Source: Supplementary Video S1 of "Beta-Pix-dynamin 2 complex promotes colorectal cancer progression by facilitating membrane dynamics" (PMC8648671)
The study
The authors work mainly with human colorectal adenocarcinoma cell lines. They change the level of βPix, an exchange factor that activates the small GTPases Rac1 and Cdc42, look for proteins that bind it, and test what it does in cell movement, membrane protrusion and invasion.

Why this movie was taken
It is part of the single-cell tracking of SW480 cells, a line with relatively high natural βPix. Four panels are shown: Parental (untreated cells, top left), shMock (control shRNA, top right), shβPix #1 (bottom left) and shβPix #2 (bottom right), the last two being stable lines with two different shRNAs against βPix. Cells sit on Matrigel-coated plates in medium with serum. The images are greyscale transmitted light, with no fluorescent marker. The paper gives one image every 30 min for 12 h; the printed clocks (h:min:s) run from 0 to about 11:30. Each panel has a scale bar, length not stated.

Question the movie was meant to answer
Does lowering βPix change how single cells move over about 12 h, in speed or in how far they get from their start?

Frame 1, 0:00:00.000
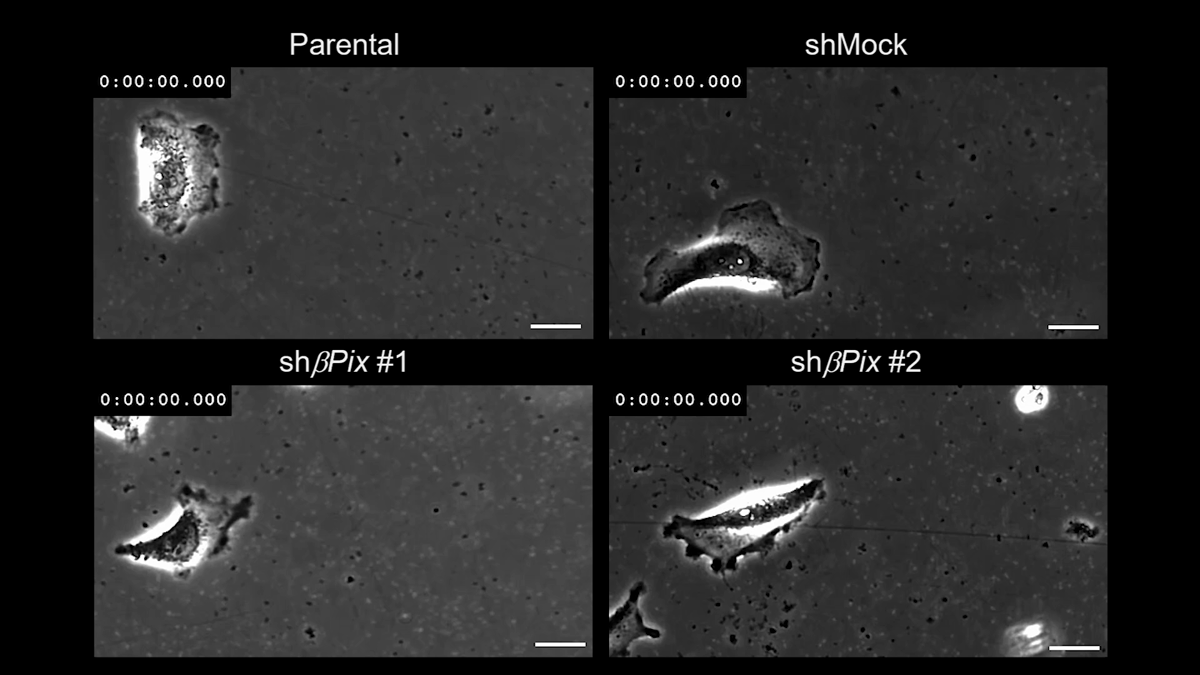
These SW480 cells move by crawling as individuals: actin polymerisation pushes a thin lamellipodium forward, integrin adhesions grip the Matrigel, and myosin pulls the cell body and rear along. In other cells, βPix is brought to adhesions with GIT and PAK, where it loads Rac1 and Cdc42 with GTP, helping to drive protrusion, renew adhesions and keep one front dominant. Depleting it could therefore slow the cells or make them lose direction, although other exchange factors might compensate. The film tests this by comparing speed with net distance from the start.

All four cells have already attached, spread and become asymmetric. The parental cell has a thick, phase-bright body along one side and a thin lamella with dark, probably ruffling, margins on the other. The shMock cell spreads a broad, smooth-faced fan ahead of its nucleus and keeps a narrower extension behind. Both knockdown cells can still protrude: #1 has a tapered end opposite ragged, pointed extensions, while #2 has a spindle-like body with a scalloped lamella along one flank. Their edges look more broken up than the shMock fan, but one cell per condition cannot establish an effect of βPix, and a still cannot show which protrusions will lead.

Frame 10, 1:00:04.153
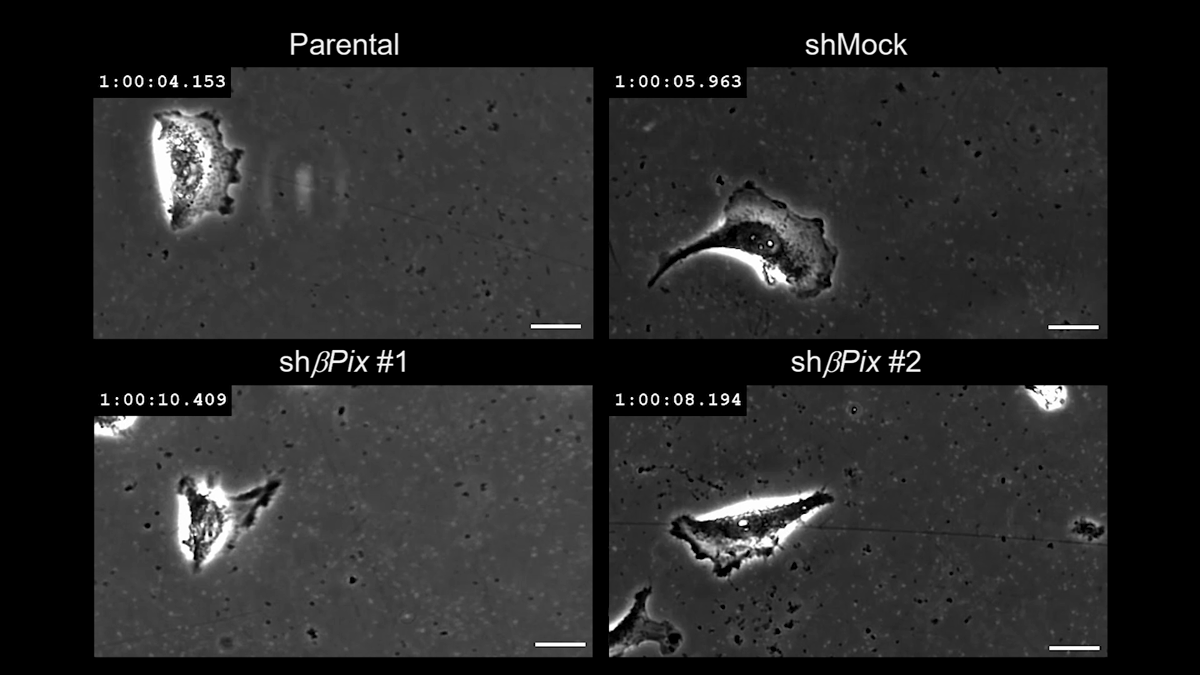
The four cells have begun to couple front protrusion to rear release in different ways. The parental cell carries its whole crescent forward, ruffled lamella leading and thick edge following, so adhesions at its rear are probably turning over about as fast as new ones form. In the shMock cell the fan and nucleus advance while the rear tip hardly moves, stretching the broad rear extension into a thin tail: the front is outrunning rear detachment.

shβPix #1 moves in two steps. In the first half hour its tapered rear pulls in with little front advance, probably by myosin contraction after adhesion release; then it pushes out a narrow, forked extension, having lost most of its earlier lamella. shβPix #2 remodels its scalloped flank and swings its body toward that lamella by about a quarter of a scale bar, roughly half the parental step. One end stays fixed, so its protrusion does produce some traction but turns the cell about that end. Since #1's body has moved about as far as the parental cell's, there is no consistent knockdown effect yet.

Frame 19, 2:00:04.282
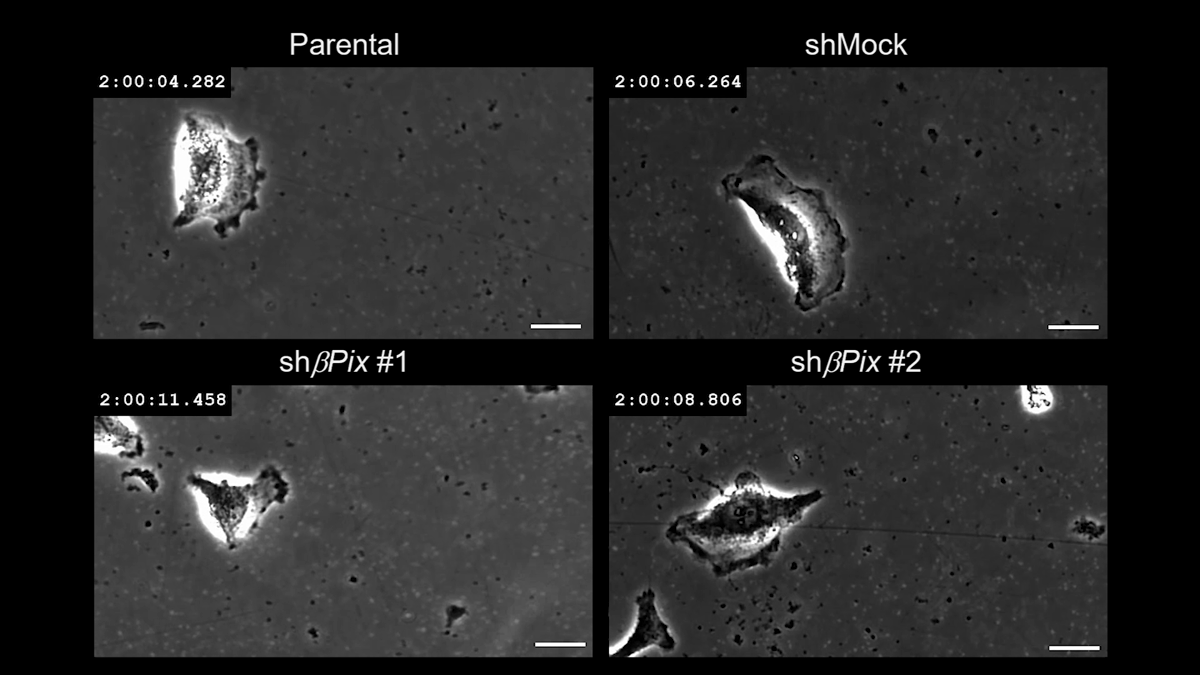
Adhesion release at the rear now sets how the control cells advance. The shMock tail shortens by about 0.7 of a scale bar in the first half hour, then pulls in completely in the second. The nucleus takes its larger step in that second half hour as the cell becomes a compact crescent behind a broad lamella, although its leading edge has gained little. Stored tension, probably from myosin, seems to be released once the rear adhesions fail. The parental cell moves its front and rear forward together at first; then its front and upper rear gain while the lower rear corner stays behind as a dark, gripped point, so its rear adhesions probably let go unevenly.

shβPix #1 turns its narrow extension into a broader, ruffling lamella whose tip barely advances, while the body shifts toward it at least as far as the parental cell moves. The extension therefore seems to grip well enough for traction. shβPix #2 flattens, exposing its nucleus, and raises a small lobe on the flank opposite its existing lamella. Both of its ends stay nearly fixed and the nucleus slips back about a quarter of a scale bar, undoing its earlier swing, so opposing protrusions probably cancel. The knockdown cells still differ from each other, so poor polarity cannot yet be attributed to βPix loss.

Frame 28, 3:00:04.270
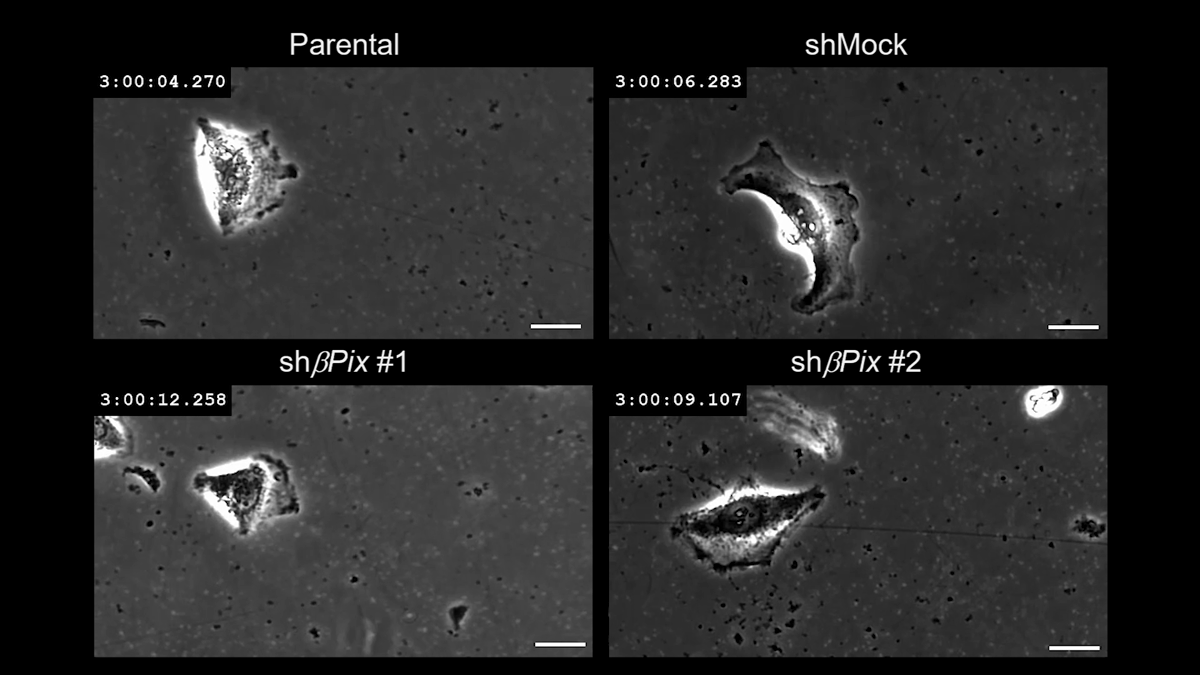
Anchorage at the cell's ends, rather than lack of protrusion, now seems to limit the shMock cell. Both tips of its crescent stay gripped while the nucleus and mid-rear edge move forward, bending the rear into a deep concave arc, probably under actomyosin tension. Its front gains little and breaks from a smooth curve into lobes, with some spreading sideways at one end. The parental cell keeps front and rear coupled: its whole body advances as the lamella narrows to a pointed leading protrusion.

shβPix #1 widens its lamella into a fan, then pulls in a trailing corner as the body follows, slightly less far than in the parental cell. It can therefore still hold one front.

shβPix #2 withdraws its small opposing lobe yet does not advance: both ends remain fixed, and its flank lamella gains no ground. This weakens my earlier idea that opposing protrusions cancel; persistent end adhesions or weak traction fit better. Since shMock is also held at its ends, that need not reflect βPix loss.

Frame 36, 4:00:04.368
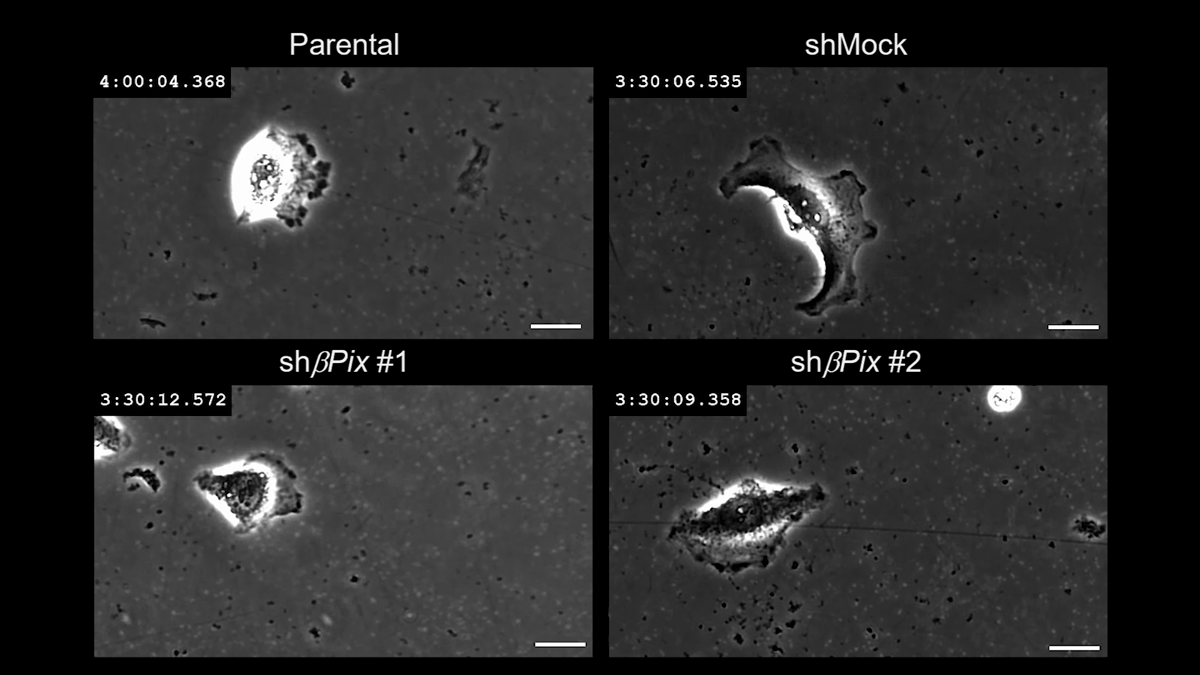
The parental cell keeps advancing by alternating which end leads: its front gains ground in the first half hour, then the rear moves farther than the front in the second. Its pointed protrusion is replaced by several dark, lobed ruffles, while the rear corners draw in and the body becomes rounder and brighter at its edge, so thicker. Weaker side and rear adhesion under myosin tension would probably produce this, without loss of the front.

The other cells have had only one new half-hour image, so their smaller changes are not yet a fair speed comparison. shMock pushes a lobe forward from mid-front and thins its lower arm as the rear edge bends inward, but both tips still hold. shβPix #1 rounds up behind its lamella with little advance and its rear point fixed, so traction may be pausing. shβPix #2 keeps both ends anchored and its body hardly changes. Continued anchorage in shMock still argues against blaming βPix loss for #2's immobility.

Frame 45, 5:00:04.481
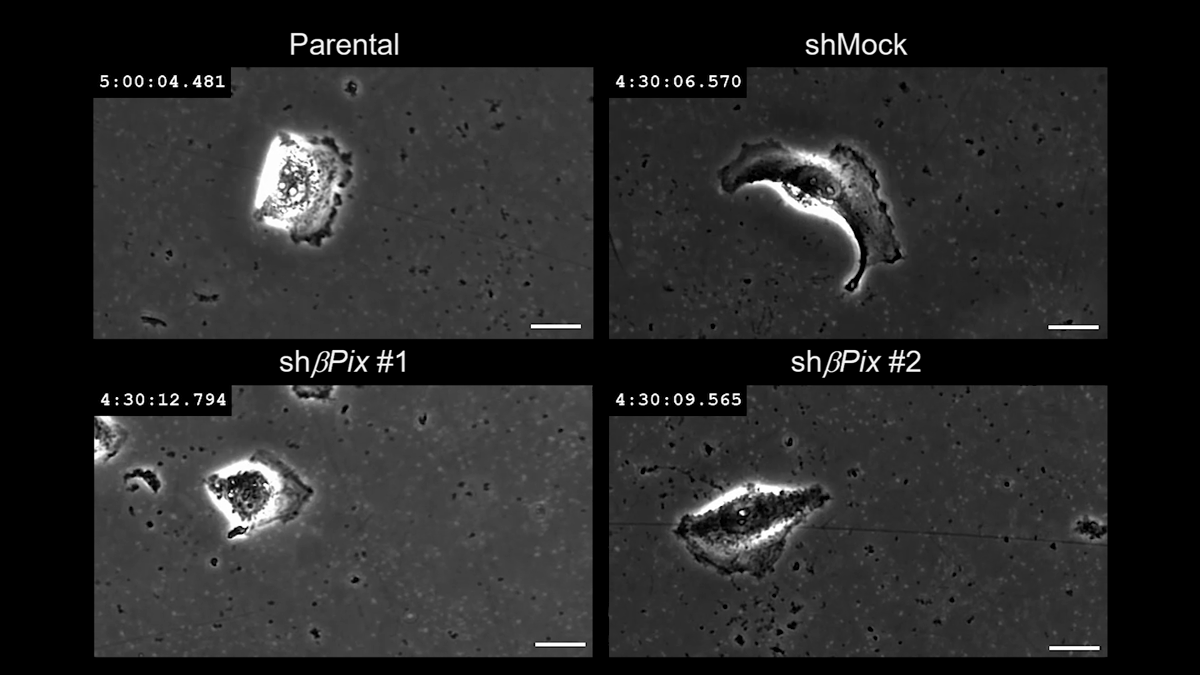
The shMock cell now breaks its anchorage at one end. Both tips hold for the first half hour; then the lower tip releases and pulls forward by about a scale bar, while the lamella spreads beside it and the nucleus advances. The other tip stays fixed, so the body swings around it, probably as actomyosin tension moves toward the better-gripped lamella.

The parental cell advances at both front and rear in each half hour. Its separate ruffles give way to a broader, thinner lamella, and its rear straightens.

shβPix #1 extends first with its rear point held, then draws that point in slightly, ending with a tapered front. What looks like a second trailing corner is probably a piece of debris caught against its lower edge. Its body gains little. shβPix #2 reshapes its flank lamella between two nearly fixed ends.

Over this matched hour both knockdown cells moved less than the controls. shMock's anchorage was partly temporary, so it is a weaker counterexample to #2's immobility than I suggested. Slow adhesion turnover after βPix loss is possible, but one cell per line cannot establish it.

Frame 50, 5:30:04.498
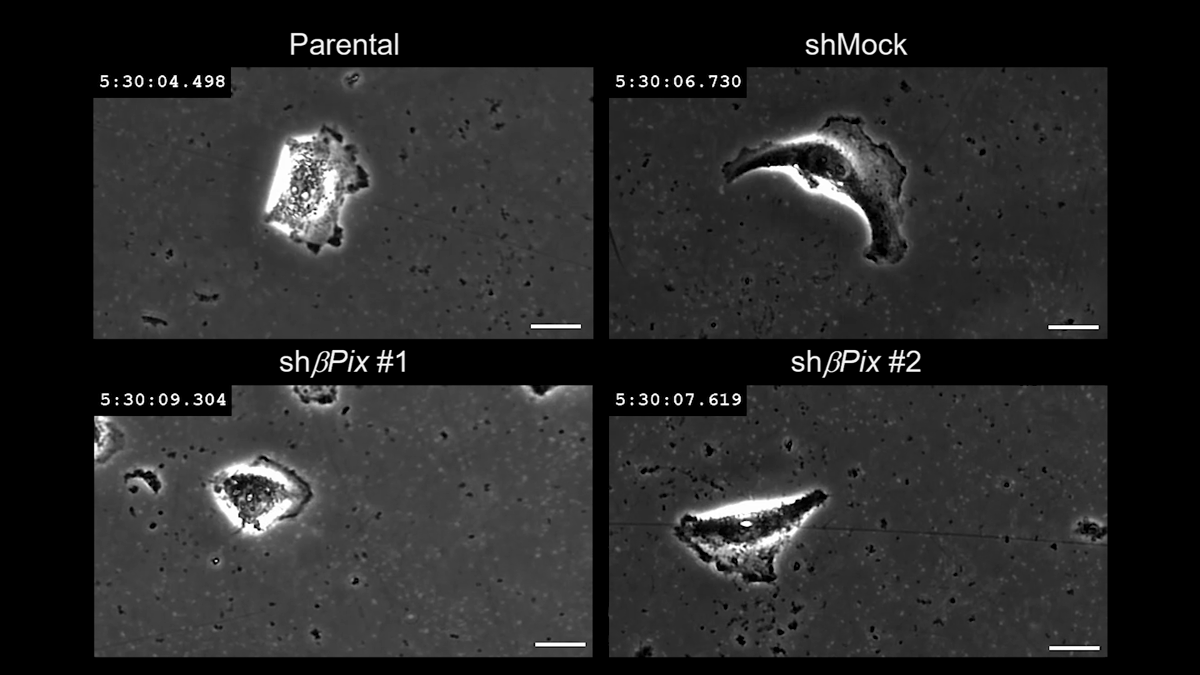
ShβPix #2 now turns its flank lamella into body movement. Little shifts in the first half hour; in the second, the nucleus moves toward that lamella by less than a quarter of a scale bar and the opposite edge changes from bulging to slightly concave, while both ends stay gripped. The brighter edge shows the body thickening too, so actomyosin is probably pulling it sideways between anchored ends, much as in shMock earlier. It swung the same way in the first hour and then slipped back, so useful traction is present but has not yet held its gain.

shMock's freed lower end finishes pulling in: a short thin tail slips first, then is absorbed into a blunt end by 5:30. Its lamella grows into a broader fan, while the opposite end narrows into a tail with its tip almost fixed.

shβPix #1 draws in its rear point slightly but gains no front; its pointed lamella becomes blunter, so rear release alone does not drive advance. The parental cell, with only one new half-hour image, again moves both front and rear forward and forms separate ruffles.

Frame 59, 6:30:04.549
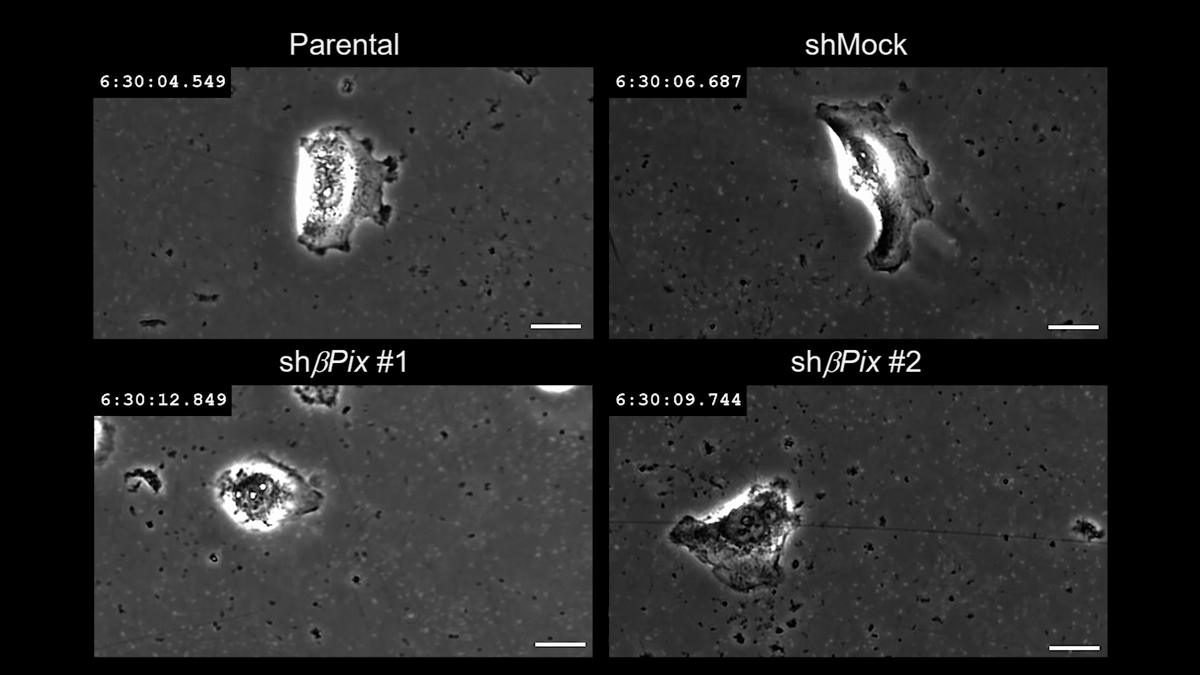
The shMock cell and shβPix #2 each free one gripped end, but only shMock turns this into clear travel. In shMock, the fan first spreads and the rear extension thins with its tip almost fixed. In the second half hour that tail is absorbed, the nucleus makes its larger step forward, and the body thickens behind a long lamella. Adhesion failure probably let actomyosin tension shorten the cell, though its lower end still barely moves.

shβPix #2 raises a small lobe opposite its flank lamella; then its narrow end withdraws and the cell broadens into a triangle. Its nucleus hardly shifts, so end anchorage alone does not explain its poor progress. This revives the earlier idea of competing protrusions, and weaker front dominance after βPix loss is possible.

The parental cell swings in its lagging rear corner first, then mainly extends its front. shβPix #1 rounds up behind a narrowing, tapered front and gains little. Both knockdown cells again travel less, but each line is still one cell.

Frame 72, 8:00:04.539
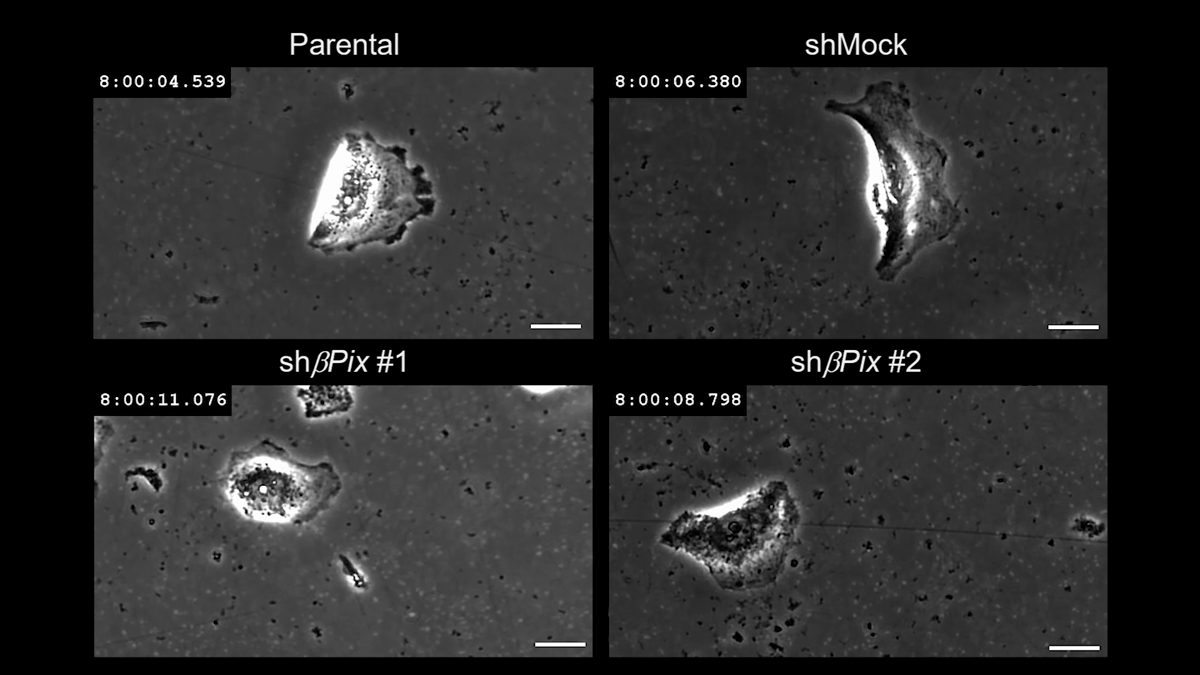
The control cells keep moving their bodies by pulling against anchored points. In the parental cell, ruffles first thicken with little advance; then the lamella pushes into a blunt point while one rear corner swings far forward and the other barely moves. Rear adhesions therefore probably release unevenly, turning the cell as it advances. shMock's front and nucleus advance while both ends hold, drawing the previously shortened upper end into a tail again and bowing the rear, even as a second lamella spreads beside that tail. This suggests repeated stretching and shortening, with tension rebuilding.

shβPix #1 scarcely changes at first, then rebuilds its tapered front into a broader lamella and adds a side lobe. Its body follows only slightly. In shβPix #2 the end that withdrew stays short; the opposite, pointed end extends a little and then holds, and the nucleus slides about a quarter of a scale bar toward it. The nucleus therefore moves away from the newly freed end rather than following the broad lamella, probably pulled toward the adhesion that still grips. Protrusion persists in both, so their weakness is probably in adhesion turnover or traction. Over this matched 90 minutes both lag the controls, still with one cell per line.

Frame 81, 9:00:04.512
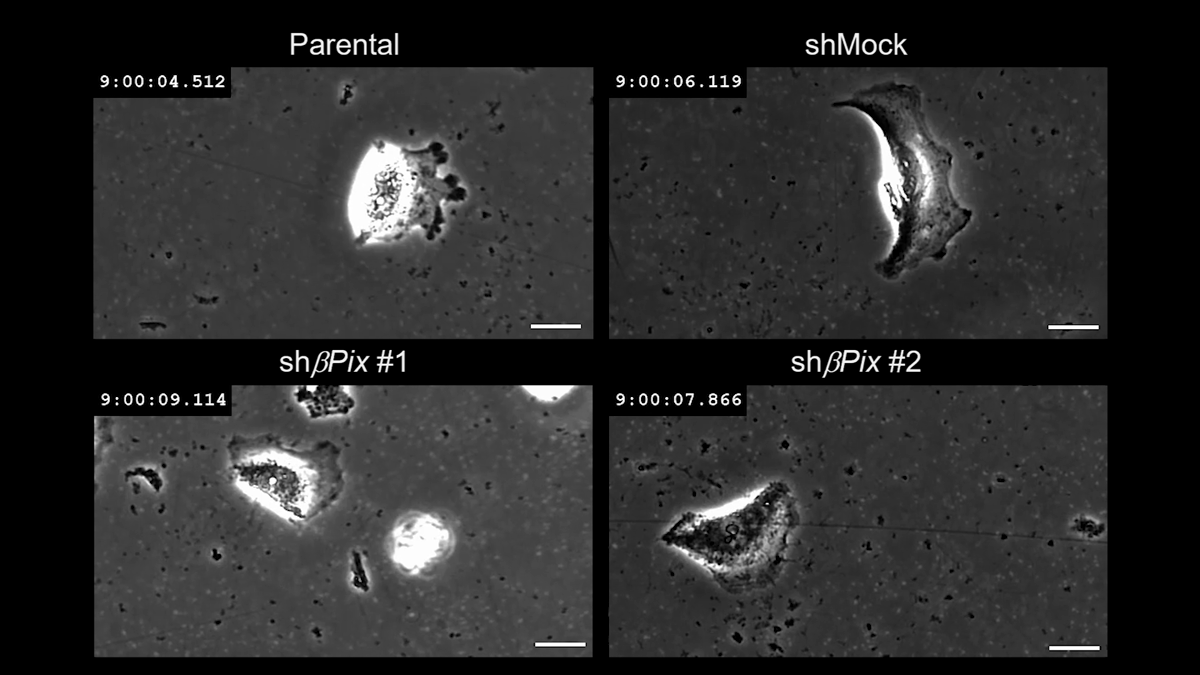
The parental cell now uses rear release to catch up with, then match, its front. In the first half hour its lagging lower rear corner swings forward more than the front advances; then both ends move about equally. The lamella draws in between separate dark ruffles and the body becomes shorter and brighter-edged, so thicker: actomyosin is probably pulling it toward still-gripped front regions.

shMock's front gains mainly in the first half hour, then sharpens into points joined by concave edges. With its lower tip fixed and upper tail slipping slightly, its body creeps forward under tension.

shβPix #1 repolarises: its lamella spreads along the upper flank, then the opposite edge straightens as the body shifts slightly toward it. It can thus organise a new front and rear, and its body keeps to its earlier course, travelling about as far as shMock's. The round neighbour has probably drifted in and shows no contact with it. shβPix #2 holds both ends and its nucleus hardly moves. Thus shMock also travels little this hour; only the parental cell clearly outpaces the knockdowns.

